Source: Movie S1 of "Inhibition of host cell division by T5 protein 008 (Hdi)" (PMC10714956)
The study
The authors look for the bacterial target of T5.008 (Hdi), a small protein encoded by phage T5, and test what it does in E. coli, using resistant mutants, time-lapse microscopy and phage infections.

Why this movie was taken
It is the empty-vector control for movies of cells expressing the phage protein from a plasmid. E. coli K-12 carrying functional, wild-type FtsZ tagged with mNeon (green) and the empty plasmid pBAD33 were placed on an LB-agarose pad with L-arabinose, the inducer (0.1% in the methods, 0.01% in the figure legend). No phage protein is made and no phage is present. FtsZ is the cell division protein that assembles into the Z ring at the division site. Green fluorescence is overlaid on a greyscale image of the cells; 100x phase objective. Single panel. Images were taken every 1 min for 60 min (61 frames); the printed clock reads 00:00 in both the first and last frames, so it cannot be used. Scale bar 5 µm according to the matching figure; unlabelled in the movie.

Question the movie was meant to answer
In cells carrying only the empty vector, where is FtsZ over time, and what do the cells do as they grow?

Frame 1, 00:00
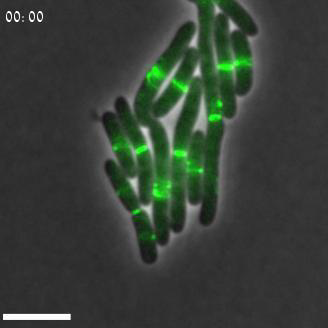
This microcolony of E. coli is growing and dividing out of step, with each cell at its own stage of building a Z ring. FtsZ is a tubulin-like GTPase. From other work, its short filaments treadmill beneath the inner membrane, anchored by FtsA and ZipA, and recruit the enzymes that build the septum. Min proteins and nucleoid occlusion keep assembly away from the poles and off the chromosomes, favouring midcell.

Here FtsZ-mNeon shows that range. Several cells hold one tight band across midcell, a condensed ring seen edge-on. In the lower-left pair, FtsZ has shrunk to a short bar at a narrow waist, so constriction is well advanced, while fainter FtsZ already gathers near the middle of each future daughter. The dim signal throughout the cells is presumably the unassembled cytoplasmic pool that feeds the rings. Poles lack FtsZ accumulation, as expected if positioning works.

Some cells are long. The curved cell appears to be one undivided cell about 18 µm long, bent round its neighbours from the upper left downward. Its upper part carries an arc-like FtsZ assembly and its lower part a multi-stranded zone, probably filaments not yet gathered into one plane. Another long cell reaches past the field's edge.

With the empty plasmid and arabinose, the movie sets the baseline: whether rings persist, constrict and re-form as cells elongate without the phage protein.

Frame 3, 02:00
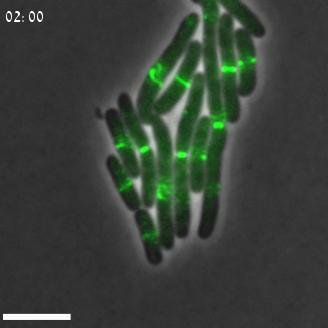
The colony has just shown FtsZ being handed over from one division to the next. In the pair that was pinched at the waist, FtsZ left the old septum within the first minute. By 02:00 the two daughters meet at distinct new poles, and the upper one has gathered its FtsZ into a thin midcell band while the lower one's is still patchy. In other work on E. coli, FtsZ disassembles before the envelope fully closes, so its loss does not by itself time separation. The freed subunits probably rejoin the pool feeding the new rings, though this signal cannot trace them.

The long cell gives a similar picture earlier in the cycle. FtsZ scattered above its bright ring draws closer to it, probably by filament bundling or exchange, and a faint band appears partway along its lower half, a likely future division site, before the current division is finished.

Elsewhere, bright rings persist while looser assemblies rearrange within a minute, as expected of dynamic filaments.

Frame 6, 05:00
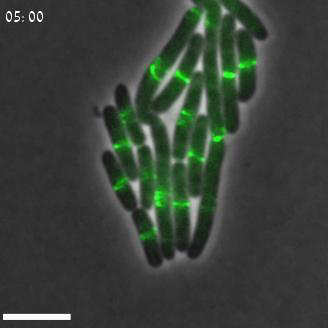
Two more cells finish constriction and hand FtsZ to their daughters, repeating the earlier sequence. In the central cell and the one two places to its left, the compact septal ring shrinks by 03:00, leaves only a faint trace at 04:00 and is gone at 05:00, when a clear notch separates the new poles. In the central pair, new FtsZ patches appear by 03:00, while the old ring remains, so assembly overlaps disassembly. The lower daughter condenses its patch into a sharp band by 04:00; the upper one's is still multi-stranded, and the left pair's are diffuse. Sisters thus mature their rings at different rates.

Elsewhere, a one-sided focus in a short cell extends into a complete, slightly oblique band, and patchy FtsZ in the rightmost short cell tightens into one, probably by lateral bundling of treadmilling filaments.

The curved cell's upper arc stays bright without closing into a flat ring, and new FtsZ gathers near that cell's upper end, which was clear of it at the start. This may be a transient polar assembly, or the start of another division site in so long a cell.

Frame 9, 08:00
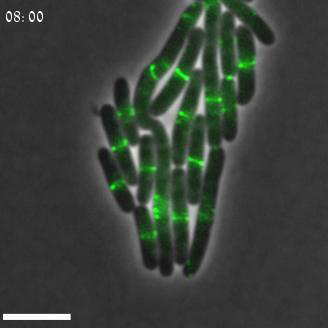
The long cell completes the handover begun at 02:00. Its old ring shrinks at 06:00, is faint at 07:00 and nearly gone at 08:00, as the envelope narrows to a deep notch. FtsZ gathers in the upper half at 06:00 and becomes a sharp band by 08:00; the lower half's early band brightens but stays diffuse, so it is a candidate division site rather than a ring. The cell to its right trails slightly: its ring closes to a small dot at the new notch while FtsZ patches appear in its lower half.

In the lower daughter of the left pair, diffuse FtsZ becomes a one-sided focus, then a complete band within three minutes, while its sister remains patchy. Condensation is not strictly one-way: the central pair's lower daughter loosens its sharp band into strands, then largely regathers it near midcell. Probably filament turnover outpaces bundling in young rings. The curved cell's lower multi-stranded zone still has not condensed, and its upper arc has not become a ring either.

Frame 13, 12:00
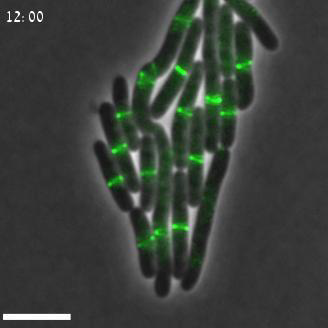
FtsZ assemblies are being sorted: most condense into rings, but some disperse. The curved cell's lower multi-strand zone becomes a ladder of bands at 09:00, then collapses toward its lower edge into one sharp band by 11:00, slightly looser again at 12:00. Lateral bundling and filament turnover probably merge these strands. In the same cell, the long-lived upper arc breaks at 09:00 into a thin strand with scattered FtsZ and becomes a fan of strands, while FtsZ near its upper end spreads into a ladder and gathers into a band. One cell is thus remodelling three sites at once.

The upper of the two far-left cells also tightens its patchy FtsZ into a band. The cell right of the long cell finishes its handover: its septal dot disappears by 09:00, and its lower daughter turns scattered FtsZ into a band by 11:00, while the upper daughter has none.

The long cell's daughters now sit with offset poles, so they have separated. The upper keeps a bright ring, but the lower loses its early band, leaving faint, shifting patches, so that band was never a committed ring. Min-driven redistribution is one possible explanation. Cells keep elongating, and most established rings persist.

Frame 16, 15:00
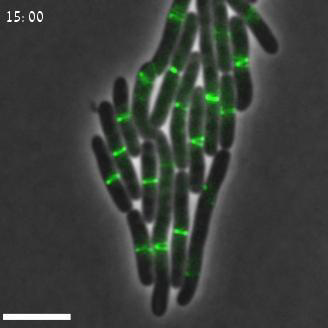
The system runs two stages at once: FtsZ-mNeon is closing one old ring while founding new ones. In the cell right of the upper-left curved region, the ring shrinks steadily from a short bar to a compact dot by 15:00 as the septum constricts. The bright ring near the colony's centre also becomes more compact, perhaps at the start of constriction.

Assembly advances elsewhere. The lowermost cell beside the curved cell turns scattered FtsZ into a thin band. The upper daughter that lacked a band at 12:00 now shows faint transverse strands, lagging its sister. In the long lower-right cell, a thin band persists near the lower quarter and a shifting patch near the upper quarter, with little at midcell. Probably Min and nucleoid positioning favour those sites, but neither is yet a committed ring.

One central cell's band splays into a V while that cell slides past its neighbours, so strands can still rearrange within a ring. Cells keep lengthening, as the extending lower poles show.

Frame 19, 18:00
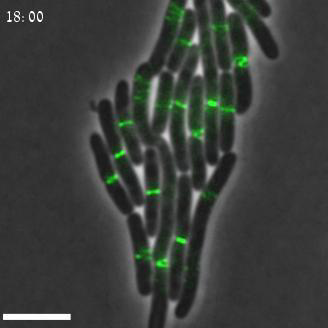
The colony completes another division and FtsZ handover while other rings begin to close. In the cell right of the upper-left curved region, the septal dot is faint at 16:00 and gone by 17:00; by 18:00 the new poles are distinct. The upper daughter gathers FtsZ into a thin band by 18:00, while the lower still has faint strands, another pair of sisters out of step.

The bright ring near the colony's centre shortens across the cell, supporting early constriction there, and a lower cell's ring shortens and brightens too, probably as its septum begins to close.

Young assemblies remain unsettled. A one-sided focus in a central cell becomes a complete band, but the band in the upper curved region spreads into a ladder, and the lowermost left cell's new band loosens. The long lower-right cell loses its lower band while its upper patch becomes a faint band, so the lower site was not committed. Filament turnover probably still outweighs bundling in these assemblies.

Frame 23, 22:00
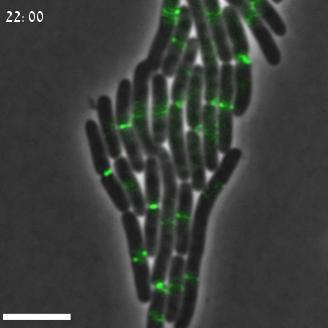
Several rings reach the end of constriction almost together, and FtsZ moves on to the daughters. In the lower cell right of the curved cell, the septal bar shrinks to a dot by 20:00 and is gone by 21:00, when distinct new poles appear. The upper daughter already has faint FtsZ at 20:00 and condenses it into a thin band by 22:00; the lower remains patchy. The second cell from the left follows a minute later, with diffuse FtsZ visible in its lower daughter only.

Two central rings also fade at deepening notches, including a splayed one, so an irregular assembly need not block division. The far-left cell's ring tightens at a narrowing waist, and the ring of the cell left of the curved cell shortens, indicating constriction.

In the long lower-right cell, FtsZ fades from the upper site and returns to the lower one. I dismissed that site too soon; probably neither site has stable enough filaments to hold FtsZ yet.

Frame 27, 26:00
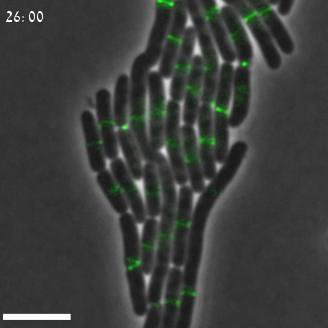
Another wave of divisions releases FtsZ, and it now includes the curved cell. Its lower V-shaped assembly sits in a notch that deepens from 22:00, and its signal falls to about a sixth by 25:00, far faster than the general dimming, so this long cell can also cut off a daughter. Fresh diffuse FtsZ gathers higher up in the part that remains.

The septal bar left of the curved cell is gone by 24:00. In the far-left cell it shrinks to a dot, then vanishes by 25:00. Both pairs now have separate poles, with FtsZ patches or faint bands inside each daughter. The two central notches noted at 22:00 also lose their FtsZ, and diffuse zones appear near the middle of their four daughters. A third central cell keeps a small septal focus while its lower half condenses diffuse FtsZ into a band, so assembly again overlaps disassembly. Two other rings narrow to dots at deepening waists, at the colony's right edge and third from the left.

Sister order is not fixed: in the pair second from the left, the initially empty upper daughter forms a thin band while the lower stays diffuse. In the long lower-right cell, the lower site strengthens into a band as the upper fades, probably reflecting filament bundling; this weakens my suggestion that neither site could hold FtsZ.

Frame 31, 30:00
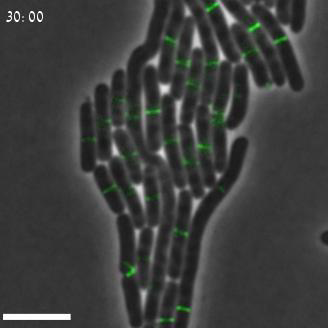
The daughters of the recent divisions are now mostly turning diffuse FtsZ into rings. In the third central cell's pair, the old septal focus fades while the lower daughter's loose strands tighten into one sharp band and the upper daughter gains a thin one. A cell beside the curved one goes from a broad zone to a sharp band within two minutes, probably by lateral bundling of treadmilling filaments.

The two septal dots at the right edge and third from left vanish by 27:00. The right-edge upper daughter swings away within that minute, as if the last envelope link gave way, and lines up beside its neighbours. It forms a band by 30:00, while faint FtsZ lingers at its new pole, so not all FtsZ leaves the septum before separation; its sister stays nearly empty.

Sharp bands can still loosen: one near the right edge spreads into a ladder. In the long lower-right cell, the lower band tightens and the upper site returns as a thin band, so its fading at 26:00 was temporary.

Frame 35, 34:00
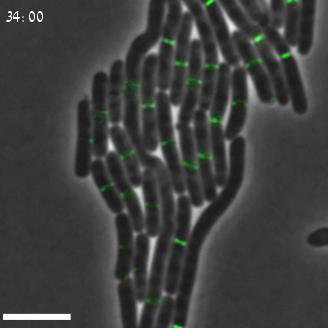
The colony closes one division with a misshapen ring while many younger rings tighten. In the lowermost left cell, the splayed assembly collapses into a dot at the notch by 32:00 and is gone at 34:00, when the poles are distinct; the upper daughter already shows a faint band. That adds to the evidence that an irregular assembly can still complete division. Near the right edge, the ladder gathers into one band by 32:00 and shortens by 34:00, perhaps starting constriction, as two rings at the upper right also shorten. The nearly empty sister there turns diffuse FtsZ into a thin midcell band, while faint FtsZ still lingers at the other sister's new pole.

Other sites remain unsettled. The far-left band fades to a one-sided trace. In the curved cell, the patch disappears and a new one assembles farther up, more than cell movement explains, probably by disassembly and regrowth. The long lower-right cell loses its upper band again but keeps a strong lower one, so only the lower site looks stable.

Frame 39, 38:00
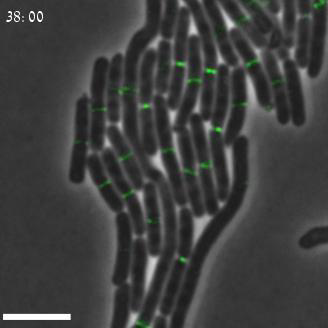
Three more septa close and lose FtsZ, while younger daughters keep sorting filaments into rings. At the upper right, two shortened rings shrink and fade within a minute or so of each other, and by 38:00 both pairs meet at separate poles. One lower daughter already has a loose midcell band; the other is nearly empty. The upper-central cell's ring contracts to a dot by 36:00 and is gone at 38:00, leaving diffuse FtsZ in its lower daughter. Three other rings shorten to compact bars, indicating continuing constriction.

The far-left cell's one-sided trace and its neighbour's patches become thin bands, probably as filaments bundle laterally. The curved cell's upper part nearly loses its band at 35:00–36:00, then rebuilds it close to the same place, so FtsZ can return to a site without yet being committed to divide there. Conversely, the lowermost left daughter's early band almost disappears.

FtsZ still lingers at the right-edge sister's new pole while her midcell ring sharpens, so this polar remnant does not prevent ring assembly.

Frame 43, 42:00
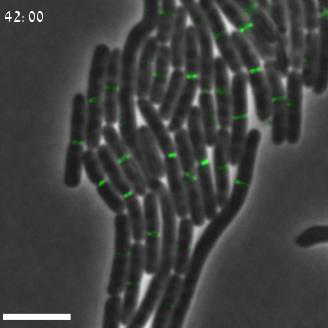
The colony reaches another cluster of septal closures, showing that Z-ring handover continues undisturbed with the empty vector. The compact rings left of centre, near the centre-right and in the lower cell dim at 39:00 and are almost gone by 40:00; an upper ring follows at 41:00, and its neighbour keeps only a faint trace at 42:00. The lower cell was born from the septum that closed near 21:00, so it divided after about 19 minutes, a fast growth rate as expected on rich medium. FtsZ is already reassembling in several daughters: the centre-right pair's upper daughter forms a loose band while the lower stays diffuse. The left-of-centre sisters then lose alignment as another cell's pole slides between them, so they have probably separated fully.

Several rings shorten into compact bars, with a narrowing waist in one left-hand cell, as expected of constriction. The nearly empty daughter at the upper right gains a thin band, and the long lower-right cell regains its upper band about 4 µm from its pole. The curved cell loses its rebuilt upper band by 40:00, and by 42:00 faint FtsZ appears about 2 µm farther along it, level with its neighbours' new poles; this is a new site.

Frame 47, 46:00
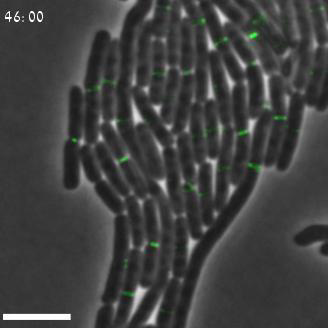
The microcolony closes another cluster of septa, and division stays asynchronous but complete. Four compact rings, two at left-centre and two in central cells, dim at 43:00 and are gone by 45:00. Each pair then meets at distinct poles, and the central daughters begin to slip out of line, so their envelopes have probably separated. Two further rings, upper-centre and upper-right, shrink to dots at 45:00 and are faint at 46:00. The outermost left cell's ring also contracts to a dot at its waist, and one lower cell's ring shortens to a bright bar.

Elsewhere FtsZ is still condensing: two adjoining strands in a left-hand cell merge into one band, and diffuse FtsZ in a lower-left cell sharpens into another, probably through lateral bundling. Daughters of the newest divisions show only faint FtsZ, but the whole colony's fluorescence has been fading since the start, probably by bleaching, so this need not mean less FtsZ. The curved cell turns the faint FtsZ at its new site into a thin band, which holds its place from 44:00.

The long lower-right cell's upper band persists and brightens at a similar distance from its pole, so I was wrong that only its lower site looked stable.

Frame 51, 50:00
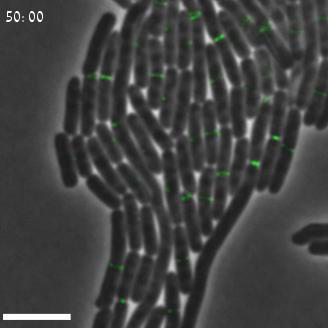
The microcolony closes another group of septa, while new FtsZ in the newborn cells becomes hard to follow. In the outermost left cell, the septal dot fades at 47:00 and is gone by 48:00; the lower daughter then swings out of line, so the envelopes have probably separated. A left-hand ring is lost by 48:00, a lower one by 49:00 and the central one by 50:00, each leaving distinct poles. Most of these daughters show only dim FtsZ. Their rings may not have formed yet, but bleaching has by now removed most of the colony's fluorescence, so early assembly could be present and too faint to see.

Older daughters are further along. The far-left pair of neighbouring cells and a lower-left cell turn patches into thin bands, while one central assembly stays ragged. Rings at the right and lower left shorten to compact bars or dots, indicating constriction. The long lower-right cell's upper ring also becomes more compact, perhaps starting constriction. The curved cell keeps its thin band at the same site, with an extra patch beside it only at 50:00; after so many assemblies that came and went, this one looks steadier.

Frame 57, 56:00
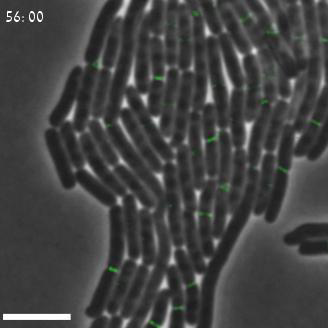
The microcolony closes six septa, including the one that finally divides the long lower-right cell at its once-flickering upper site. That ring shrinks from 52:00, is faint at 55:00 and almost gone at 56:00, leaving a deep notch. A site that lost and regained FtsZ can therefore still divide, cutting a daughter of ordinary length from a cell that stays very long. The long daughter shows no ring in its visible part.

The ragged central assembly collapses to a dot by 53:00 and disappears by 55:00 at a notch, again showing that an uneven ring can still constrict. Rings at the right, upper centre, left and lower left also vanish, leaving separate poles. Most daughters show little FtsZ, though bleaching now hides weak assembly. The curved cell's band, in place since 44:00, shrinks to a small trace at one side, probably as the cell begins to constrict there.

Other cells are still building. A multi-stranded central zone and its upper neighbour sharpen into bands, and thin bands strengthen in the lower cells, probably through lateral bundling. One right-of-centre band instead loosens into patches, so even sharp rings can unbundle.

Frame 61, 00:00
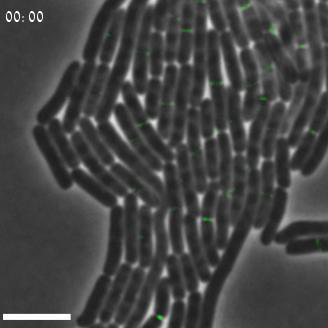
The microcolony ends the hour (the clock has rolled over to 00:00) still turning rings over into finished septa. The curved cell now divides within view for a second time: the FtsZ band it had held near its bend is a trace at 57:00 and gone at 58:00, when a septum line crosses the cell, and by the end a notch separates two poles. A cell that had lost earlier assemblies could thus still settle on a site and divide there.

In the right-edge cell the ring shrinks to a dot by 58:00 and is gone at 59:00; its daughters then meet at distinct, offset poles, so their envelopes have probably separated. The lower-left ring and the one in the upper-left centre follow a similar course, the central dot disappears at the last minute, and two lower rings are lost, all at clear notches. One bottom ring is still a compact dot.

FtsZ meanwhile forms new thin bands in two oblique left-hand cells and sharpens bands higher up, while the patchy central assembly loosens and fades. Newborn daughters remain dim, which bleaching alone could explain.

With the empty vector, then, FtsZ repeatedly assembles, constricts and leaves as cells elongate and divide, including the long ones.

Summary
FtsZ polymerises under the membrane into a Z ring that recruits the septum-building machinery. From other work, Min proteins and nucleoid occlusion favour midcell, and treadmilling filaments bundle into the condensed ring.

At the first frame, neighbouring cells held patchy, multi-stranded or tight FtsZ-mNeon bands, and one pair was already deeply constricted. From 02:00 onward a cycle repeated out of step across the colony. Loose FtsZ condensed into a band, the band shortened to a dot at a notch, FtsZ left, and the daughters built new bands, sometimes before the old septum had cleared. One line of descent lost its septal FtsZ near 05:00, 21:00 and 40:00, so it divided every 16–19 minutes. Clusters of closures came near 05:00, 22:00, 26:00, 40:00, 45:00 and 50:00–56:00. Young assemblies often splayed, faded or re-formed, yet splayed ones could still complete division (26:00, 34:00, 55:00). Two cells stayed very long with shifting FtsZ, but both divided: the curved cell near 26:00 and 58:00, the lower-right one near 56:00. The microcolony became crowded and bent. Fluorescence faded throughout, in the cytoplasm as well as the rings.

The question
With the empty vector, FtsZ assembles mainly as transverse bands near midcell, constricts with the septum, and reappears inside the daughters, while cells grow and divide repeatedly. The frames at 00:00–12:00 show placement and handover most clearly; 26:00 and 42:00 show rings at every stage; the last frame shows many short, separated cells.

The movie answers this clearly for most cells. It is partial for late ring abundance: the cell background falls by more than half in the first 16 minutes and also falls in companion movies, including one whose cells do not divide, so bleaching is the likely main cause. It is also partial for long cells that cross the field's edge. Occasional elongation and unstable FtsZ occur without the phage protein, so judging the protein's effect needs comparison across many cells.

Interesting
1. Long cells coexist with normally dividing neighbours, and choose division sites slowly. The curved cell, about 18 µm long at the start, built an arc that broke up, divided at a V-shaped assembly instead, and later held a band from 44:00 to 57:00 that also divided. The long lower-right cell's FtsZ flickered at two sites before the upper one cut off a daughter of ordinary length. Too little FtsZ for the cell length, or altered Min or nucleoid positioning, could explain this. The instability is clear, its cause a guess. Imaging MinD and DNA with FtsZ, over a wider field, would test it.

2. Sisters often mature their rings at different times, in no fixed order. Unequal FtsZ inheritance or daughter size could set the delay. I am confident in the asynchrony, not the cause. Measuring FtsZ and length at birth against ring timing would test it.

3. FtsZ lingered at one daughter's new pole from 27:00 to at least 44:00 while her midcell ring formed. In Bacillus subtilis, FtsZ rings remain at new poles after division until Min helps remove them (PMC7078482). Slow septal disassembly is possible here too, but this is one cell, so confidence is low. Tracking many new poles, with and without ClpX or MinC, would test it.

